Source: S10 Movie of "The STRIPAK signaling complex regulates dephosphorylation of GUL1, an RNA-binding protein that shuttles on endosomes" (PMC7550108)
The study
The authors work with the filamentous fungus Sordaria macrospora and the STRIPAK signalling complex (striatin-interacting phosphatase and kinase). They compare protein phosphorylation in wild type and STRIPAK mutants, then study one protein, GUL1, a homolog of the yeast RNA-binding protein Ssd1, using deletion and phosphorylation-site mutants and live imaging.

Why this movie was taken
It is part of the live imaging of GUL1 in different strains. Here GUL1-GFP is filmed in a living hypha of a strain lacking pro45, the gene for a STRIPAK subunit homologous to mammalian SLMAP (label in frame: dpro45::gul1-gfp). Single panel, one channel in greyscale; brightness is GUL1-GFP fluorescence. No other marker is shown. Laser-excited epifluorescence, 63x objective, 150 ms exposure, about 150 frames. The printed clock is in seconds and runs from 0 to 106.640, about 0.7 s per frame. Scale bar 10 µm. Kymographs were made from movies of this kind.

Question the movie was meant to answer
How is GUL1-GFP distributed in a hypha without PRO45, and does its signal change position over time?

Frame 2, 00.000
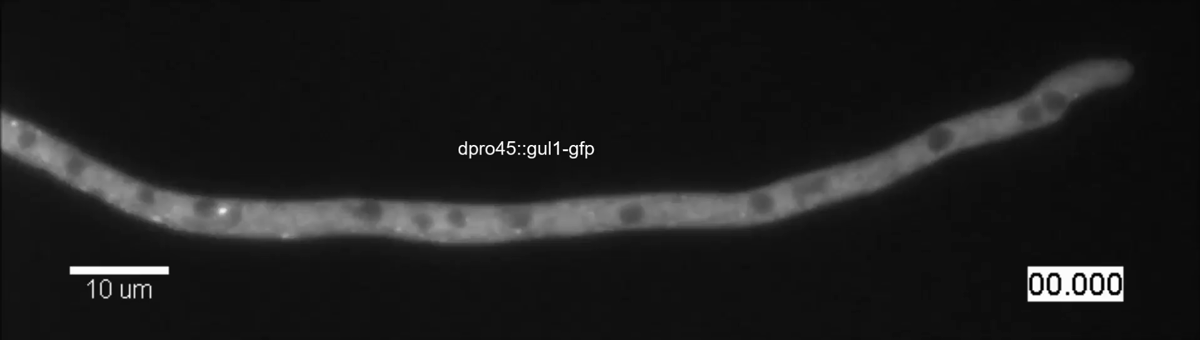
The system is a single hypha of *Sordaria macrospora*, a tube about 4 µm wide that normally extends at its tip while motors on microtubules carry organelles and RNA–protein particles along the cytoplasm behind it. GUL1 is the homolog of yeast Ssd1, which binds mRNAs, many encoding cell wall proteins, and controls their translation and localization. STRIPAK combines a PP2A phosphatase with kinases. PRO45, its SLMAP-like subunit, is known from other work at the nuclear envelope, ER and mitochondria. Deleting pro45 therefore tests whether GUL1 needs an intact complex for its distribution or movement.

At the start, this hypha holds most of its GUL1-GFP in the cytoplasm, as a continuous, slightly mottled signal reaching the tapered apex. GUL1 is depleted from round bodies about 2 µm across; their size and spacing suggest nuclei, although vacuoles are possible without a marker. The last several micrometres of the apex lack such bodies, as is common in growing hyphae, but one frame cannot show growth. A minority of GUL1 forms puncta, mainly in the part farther from the tip: a bright one beside a dark body and fainter ones near the cell edge. So puncta can form without PRO45; whether they travel or stay anchored is still open.

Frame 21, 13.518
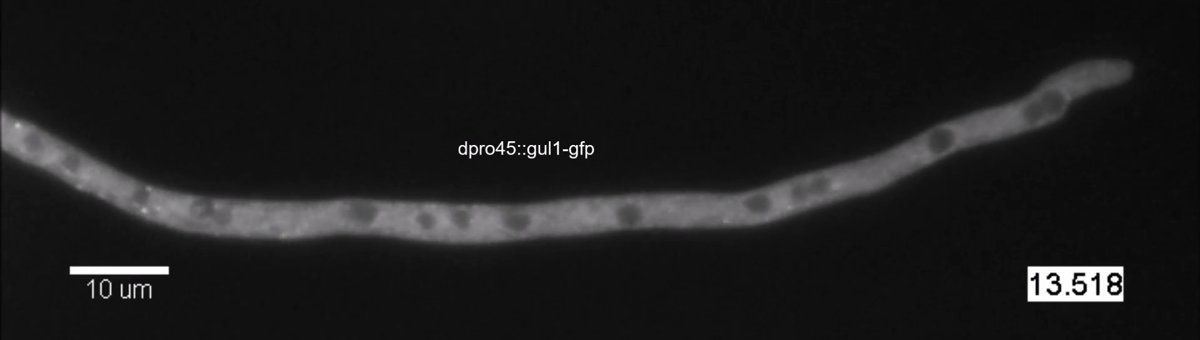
The hypha ships some of its GUL1 toward the tip while holding other GUL1 in place. The brightest punctum, beside a dark body in the older part, barely moves for about 3 s, then sets off toward the tip, speeding up to about 1.5–2 µm/s and covering nearly 5 µm by 6.4 s before it becomes too faint to follow. Straight movement at that speed is probably motor transport along microtubules; in Ustilago, mRNA-binding proteins ride endosomes in this way (PMC4466420). A fainter punctum in the front half moves 2–3 µm the other way between about 3 and 6 s. So GUL1 can still enter directed transport without PRO45.

A punctum at the cell edge instead keeps its place throughout, as if tethered near the cortex. GUL1 puncta are therefore of at least two kinds, carried and held.

The GUL1-poor bodies shift by up to about 1 µm without a common direction, which argues against bulk flow. Near the apex two draw together, and farther back an elongated one resolves into two, probably neighbours separating or changing focus. The tip does not measurably advance.

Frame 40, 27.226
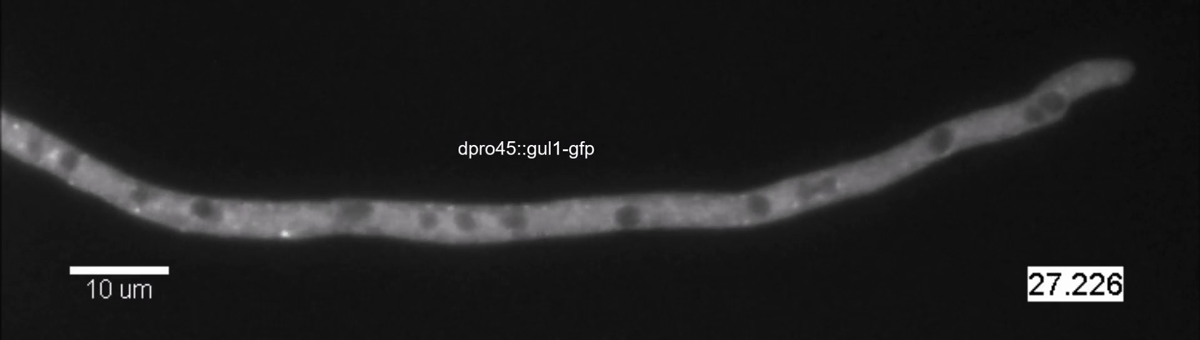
The hypha shuttles GUL1 both ways along its middle stretch while keeping other GUL1 fixed. One punctum runs about 3.5 µm toward the tip from 18.6 to 21.5 s, then slows to a creep as it comes alongside a GUL1-poor body. Another runs 2–3 µm forward in 1.5 s, and a third moves rearward a little over 1 µm between 15.7 and 17.2 s. Speeds of about 1–2 µm/s and opposite directions fit motors on microtubules and exclude flow of the whole cytoplasm.

The punctum at the cell edge in the older half is the same one that has been there from the start. It stays within about 0.3 µm and becomes brighter and more compact from about 25 s, through recruitment or better focus. It is probably held at the cortex, perhaps on a membrane or in a stalled mRNA–protein particle. Another punctum, beside the paired GUL1-poor bodies in the front half, settles by about 16–18 s and then hardly moves.

Farther back, two neighbouring dark bodies become one smooth outline, probably by overlap. Most GUL1 remains cytoplasmic. The tip still has not advanced in 27 s; without wild type here, that cannot be attributed to PRO45 loss.

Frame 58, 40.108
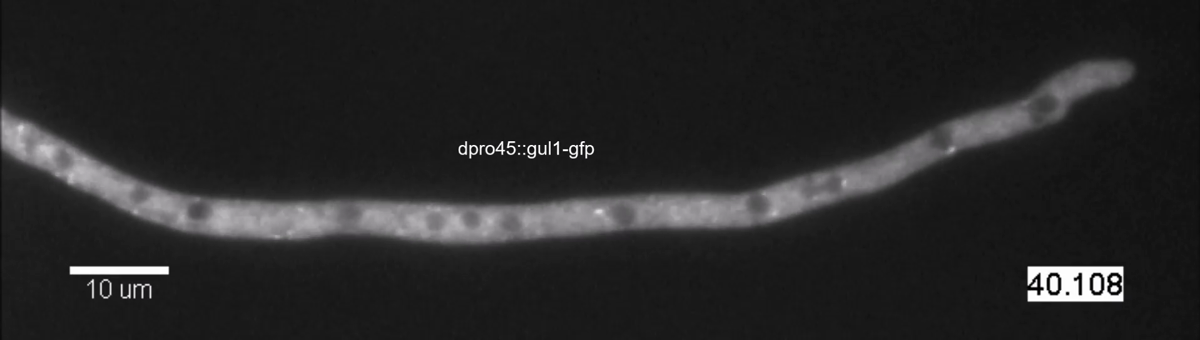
The hypha now delivers GUL1 to a dark body by directed transport. In the front half, a punctum travels about 6 µm toward the tip from 32.9 to 38.6 s, at about 1 µm/s, passes along one GUL1-poor body and stops at its forward side, where it stays to 40.1 s. At least one of the puncta seen beside dark bodies at 40.1 s has therefore arrived rather than assembled there; for the others, local assembly or better focus remains possible, since the whole cell is brighter in this frame. Fainter puncta at mid-hypha also run, mostly toward the tip.

Other puncta stay held at the cortex. In the older part, two at the cell edge near dark bodies keep within about 0.3 µm throughout. The brighter cortical punctum farther forward fades from about 31.5 s and loses its compact form by 33.6 s; it may have disassembled, detached or left focus.

The two bodies behind the apex are still separated by a thin line of GUL1 at about 30 s. After that they overlap, and by 40.1 s the larger one lies over a faint remnant of the smaller. Overlap in depth explains this better than fusion. The tip still does not advance.

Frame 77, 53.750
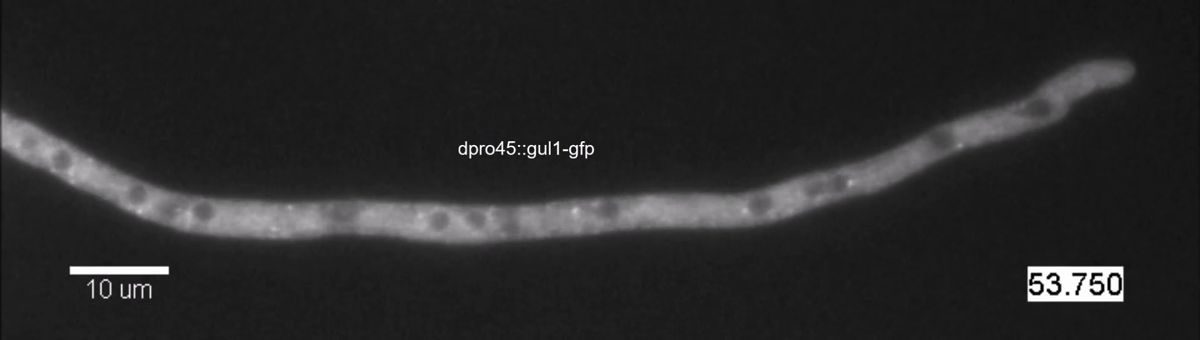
The hypha carries GUL1 over several micrometres in both directions and also begins to pull one of its larger bodies rearward. In the oldest part, a punctum that had been nearly stationary departs toward the tip at about 40 s and travels 4–5 µm in roughly 5 s. From about 45 to 52 s two puncta, one behind the other, run forward through the stretch behind mid-hypha, each at about 1 µm/s and the longer for some 6 µm. Others move rearward, one at about 0.4 µm/s for over 2 µm ahead of the mid-hypha body. Directed, two-way motion is probably microtubule transport, which this PRO45-less cell still performs.

The mid-hypha dark body retreats about 1.2 µm, increasingly after 49 s, while a punctum behind it shifts roughly 2 µm the same way. Shared attachment or a local cytoskeletal pull would fit; bulk flow is unlikely because some bodies barely move.

Closer to the tip, a punctum at the edge of another dark body creeps about 1 µm forward, then stops and dims, as if on a slack tether. From about 49 s, the body behind the apex draws out into a teardrop tapering rearward; a pulled nucleus or a deforming vacuole would both fit. The tip remains stationary.

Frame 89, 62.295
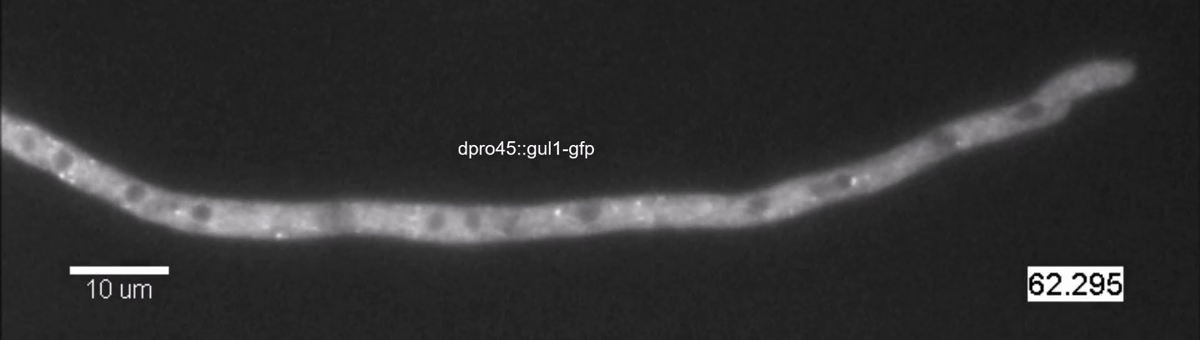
The hypha pulls one mid-hypha body steadily rearward, far more slowly than it carries GUL1 particles. The GUL1-poor body retreats about 2 µm in 8.5 s, and the punctum behind it moves nearly as far at the same pace, about 0.2 µm/s, keeping roughly 3 µm between them. This shared, slow motion favours a common moving cytoskeletal or membrane framework. A second punctum, 4–5 µm ahead of the body, brightens by 58 s and drifts rearward by about 1 µm. Bodies farther back barely shift, so flow along the whole cell remains unlikely.

GUL1 runs continue in the older part. By 62.3 s one punctum in the oldest stretch is moving toward the tip at about 0.6 µm/s, and another has covered most of the way to the cortical punctum farther forward at about 1 µm/s. Transport and anchoring thus share the same stretch of cell.

Elsewhere GUL1 stays anchored. The punctum beside the paired bodies nearer the tip moves less than 1 µm and brightens by 62 s, and cortical puncta in the older part become more distinct, through recruitment or focus. The body behind the apex remains stretched and shifts slightly rearward, while the tip stays still.

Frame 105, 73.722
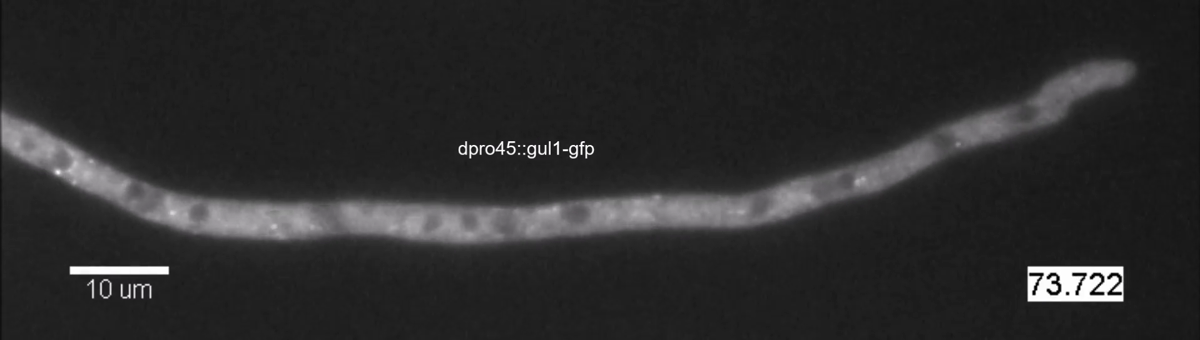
The hypha slows the rearward pull on its mid-hypha body. The GUL1-poor body retreats about 1.5 µm in 11 s, a little over half its earlier speed, while the punctum behind it shifts only about 0.4 µm and weakens at the end. Their distance therefore shrinks, which weakens the idea of a lasting common framework. The nearest bodies behind shift by about 0.5 µm or less.

GUL1 particles still move. In the oldest part, the punctum travelling toward the tip reaches the edge of a dark body by about 65 s and is no longer distinct. Another arrives beside the cortical punctum at about 63–64 s and stays there. A third swings back and forth by about 1.3 µm behind a dark body, away, back and away again, as if held between opposing motors or on an elastic tether.

Toward the tip, GUL1 stays anchored: a punctum at the cell edge beside a dark body holds its place to within a few tenths of a micrometre, and the one beside the paired bodies creeps forward by no more than about 0.6 µm.

Some puncta flicker between frames, and the whole cell is dimmer at the end, so their loss need not mean disassembly. The tip remains stationary.

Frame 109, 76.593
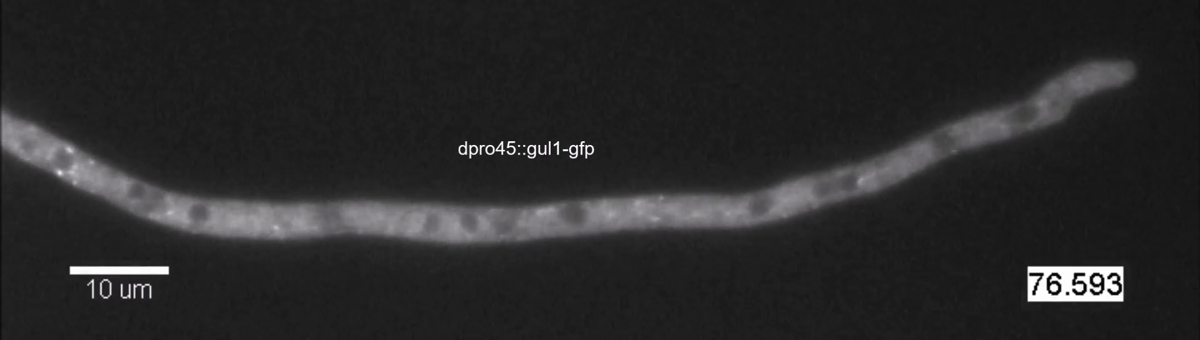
The hypha still moves GUL1 along its front half over these 3 s. Ahead of the previously pulled body, one punctum advances about 1 µm toward the tip, and farther forward another moves about as far rearward. Opposite directions in one stretch of cell point to motor-driven shuttling rather than drift; the advancing one is slow, about 0.4 µm/s, and could be pausing between faster runs.

Cortical anchoring is looser than it looked. The punctum at the cell edge beside a dark body near the front slides about 0.7 µm rearward and outward, mostly in the first 1.5 s, then nearly stops as it dims. The cell outline does not shift with it, so this is probably slack in a tether or a brief pull. The punctum at the paired bodies shifts only about 0.3 µm toward the tip.

In the oldest part, puncta flanking a dark body become more distinct, through gathering of GUL1 or focus. The mid-hypha body creeps rearward at about 0.1 µm/s, so the pull on it has weakened but not ended. Most GUL1 remains cytoplasmic, and the tip is stationary.

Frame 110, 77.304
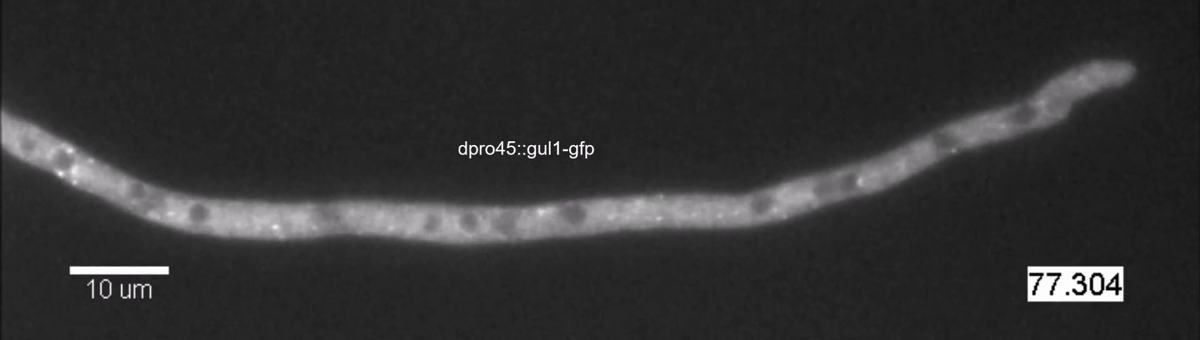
The hypha holds some GUL1 still while moving the rest, even within 0.7 s. In the oldest part, four puncta around the dark body, two against each side of the cell, stay within about 0.1–0.2 µm, which supports tethering there, since particles free to diffuse would probably shift more. In the front half, by contrast, the punctum ahead of the mid-hypha body advances another 0.3 µm or so toward the tip, and the one moving rearward covers about 0.8 µm, a speed of about 1 µm/s. Both continue the directions they already had, as directed transport would.

GUL1 signal strengthens at the forward face of the oldest body, and a broader patch becomes clearer near the cell edge farther forward. Both sites already had weak signal, so local gathering or small focal shifts are likelier than arrival by transport. The whole cell also brightens, far too fast for new GUL1 synthesis, which probably reflects illumination or exposure. The dark bodies and tip remain in place.

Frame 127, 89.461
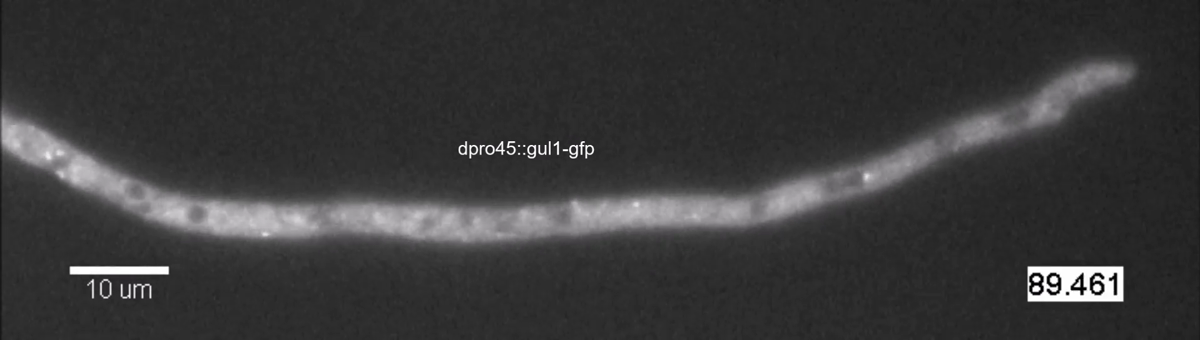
The hypha keeps drawing its mid-hypha GUL1-poor body slowly rearward: about 0.5 µm by 81.6 s and 0.9 µm more by 89.5 s, a steady creep near 0.1 µm/s. The bodies in the older part barely move, which again fits a local cytoskeletal pull better than bulk flow.

Early in this interval GUL1 is still carried. The punctum ahead of that body runs on about 2.5 µm toward the tip by 80.2 s, then fades. In the oldest part, a punctum that had been held against the dark body slips rearward by over 1 µm between 77.3 and 80.2 s and a neighbour follows more slowly, so tethering there can be released. After about 81 s no clear run is seen, although the whole cell slowly blurs, which hides weak puncta.

GUL1 remains anchored beside the paired bodies nearer the tip, where the punctum strengthens and stays at the front face of the pair within about 0.5 µm. Another punctum, well ahead of the pulled body, keeps its place and does not follow the retreat, so the two are probably not attached. The cortical punctum beside a dark body near the front holds its place, then fades as the image blurs. The tip remains stationary.

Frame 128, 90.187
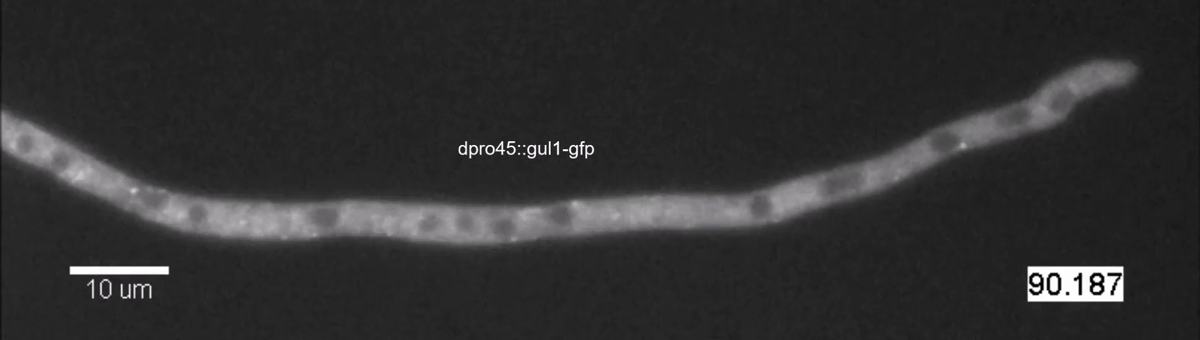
The hypha probably did not reorganise in these 0.7 s; the microscope now samples the cell at a different, sharper depth. GUL1-poor bodies sharpen together from the oldest part to just behind the apex, many at sites already faintly dark. Meanwhile the puncta around the oldest body and the bright one at the paired bodies nearer the tip vanish, and another appears beside a body closer to the apex. No transport or disassembly would plausibly act along the whole cell so fast.

GUL1 therefore probably still surrounds many excluded bodies, with its puncta at different depths beside them. In the older part, one body appears larger and about 2 µm farther forward, with a punctum near its former position; real movement cannot be excluded, but a new section is likelier.

The mid-hypha body lies at the same place before and after the change, so its rearward creep was real movement and not an effect of focus. The tip remains stationary.

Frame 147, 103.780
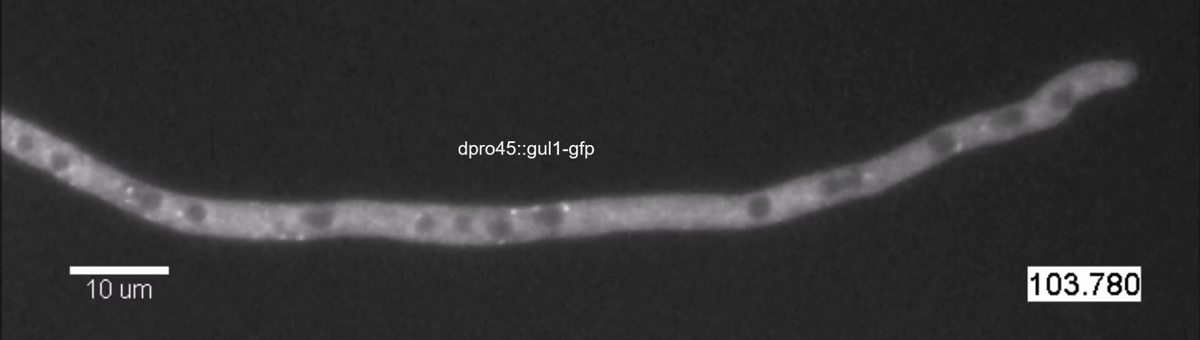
The hypha again holds GUL1 at fixed places, now with little directed movement. The punctum behind a dark body in the older part stays within about 0.5 µm throughout. Another, at the cell edge beside a body near the tip, keeps its side of the cell and shifts only about 0.3 µm rearward, weakening somewhat late on. A third settles behind the next dark body in the older part from about 95 s.

Near mid-hypha, the dark body and the punctum at its front drift back together by about 1 µm in 13.6 s, and a second punctum becomes more distinct behind the body. The slow, shared shift suggests a common attachment to whatever pulls the body.

GUL1 signal returns at the front face of the paired bodies, supporting a focus change rather than loss at 90.2 s. Straight runs of several micrometres, as seen in the first 80 s, are not evident here although the image is sharp. Transport may have quietened, or its path may lie outside this focal depth. The tip has not measurably grown.

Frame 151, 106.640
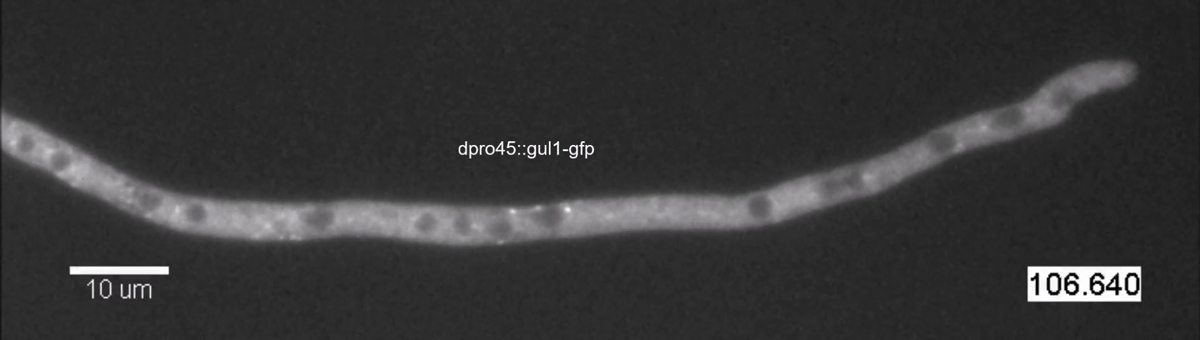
The hypha ends the movie with its distinct GUL1 puncta held in place. At mid-hypha, the puncta in front of and behind the previously drifting body keep their positions to within about 0.2 µm over 2.9 s, and the body shifts by only about 0.1 µm, so the slow rearward creep has nearly stopped. A weaker spot between the rear punctum and the body becomes clearer by the end, perhaps through local gathering or focus.

The punctum behind the dark body in the older part fades almost completely in the last frame while that body blurs, so a change of depth is likelier than disassembly. The tip stays stationary.

Without PRO45, then, GUL1 stays mostly cytoplasmic, and its puncta have two behaviours: many are held for seconds to tens of seconds beside the GUL1-poor bodies or at the cortex, while others ran several micrometres in either direction at about 0.5–2 µm/s earlier in the movie. PRO45 is therefore not essential for GUL1 transport. Whether its loss makes runs rarer, shorter or slower needs many hyphae compared with wild type.

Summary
In this hypha lacking PRO45, GUL1, an RNA-binding protein of the Ssd1 family, stays mostly in the cytoplasm up to the apex. It is depleted from round bodies, probably nuclei though vacuoles are possible, and a minority forms puncta. Some puncta are carried: one leaves a dark body at about 3 s and runs nearly 5 µm toward the tip at up to 2 µm/s, one travels 6 µm at 33–39 s and stops beside a dark body, and others run both ways, mostly within the first minute. Others are held, one at the cell edge from 0 to about 32 s and another to about 60 s. A mid-hypha body is drawn rearward about 8 µm, fastest around 54–62 s at 0.2 µm/s, then near 0.1 µm/s, almost stopping by 106.6 s. Neighbouring bodies move less or the other way, which favours local cytoskeletal pulling over bulk flow. At 90.2 s many bodies sharpen together, a change of focus. The tip does not measurably grow in 107 s.

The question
The movie answers both parts. Without PRO45, GUL1-GFP is mainly cytoplasmic, weak in the dark bodies, and punctate beside them or at the edge (00.000, 40.108, 106.640). Its signal does change position: puncta make straight runs of several micrometres in both directions, more often toward the tip, at roughly 0.5–2 µm/s (00.000–13.518, 27.226–53.750, 73.722–81.6), while others stay put (77.304, 103.780). A hypha carrying GUL1-GFP with no deletion in its label (S2 Movie) shows the same two-way shuttling alongside fixed puncta, so loss of PRO45 does not abolish it. Whether transport is rarer or slower cannot be judged: this is one hypha, 0.7 s sampling favours slower runs, and the control was filmed faster. Nor can the lack of growth be attributed to PRO45 loss.

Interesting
First, GUL1 switches between holding and running. One punctum rests, then departs (00.000–13.518); another runs and parks beside a dark body (40.108). This looks like cargo loading and delivery, as for mRNA-binding proteins riding endosomes in Ustilago (PMC4466420). I am sure of the movement, less of the carrier. An endosome marker filmed with GUL1, and microtubule drugs, in this mutant would test it. Runs also become scarce after about 80 s, even once focus is restored; light stress or chance could explain that, and more hyphae would tell.

Second, neighbouring bodies move independently. Besides the mid-hypha body, one farther back retreats about 4.5 µm over the movie, while two between them first advance about 2 µm, until roughly 50 s, then drift back. Each may have its own motor attachment. I am fairly sure of the movements; labelled histone and microtubules would test the cause.

Third, the two bodies behind the apex overlap by 40.1 s, yet two are visible from 90.2 s, farther apart. Passing each other is likelier than fusion. I am moderately sure; nuclear and vacuolar dyes in three dimensions would decide.

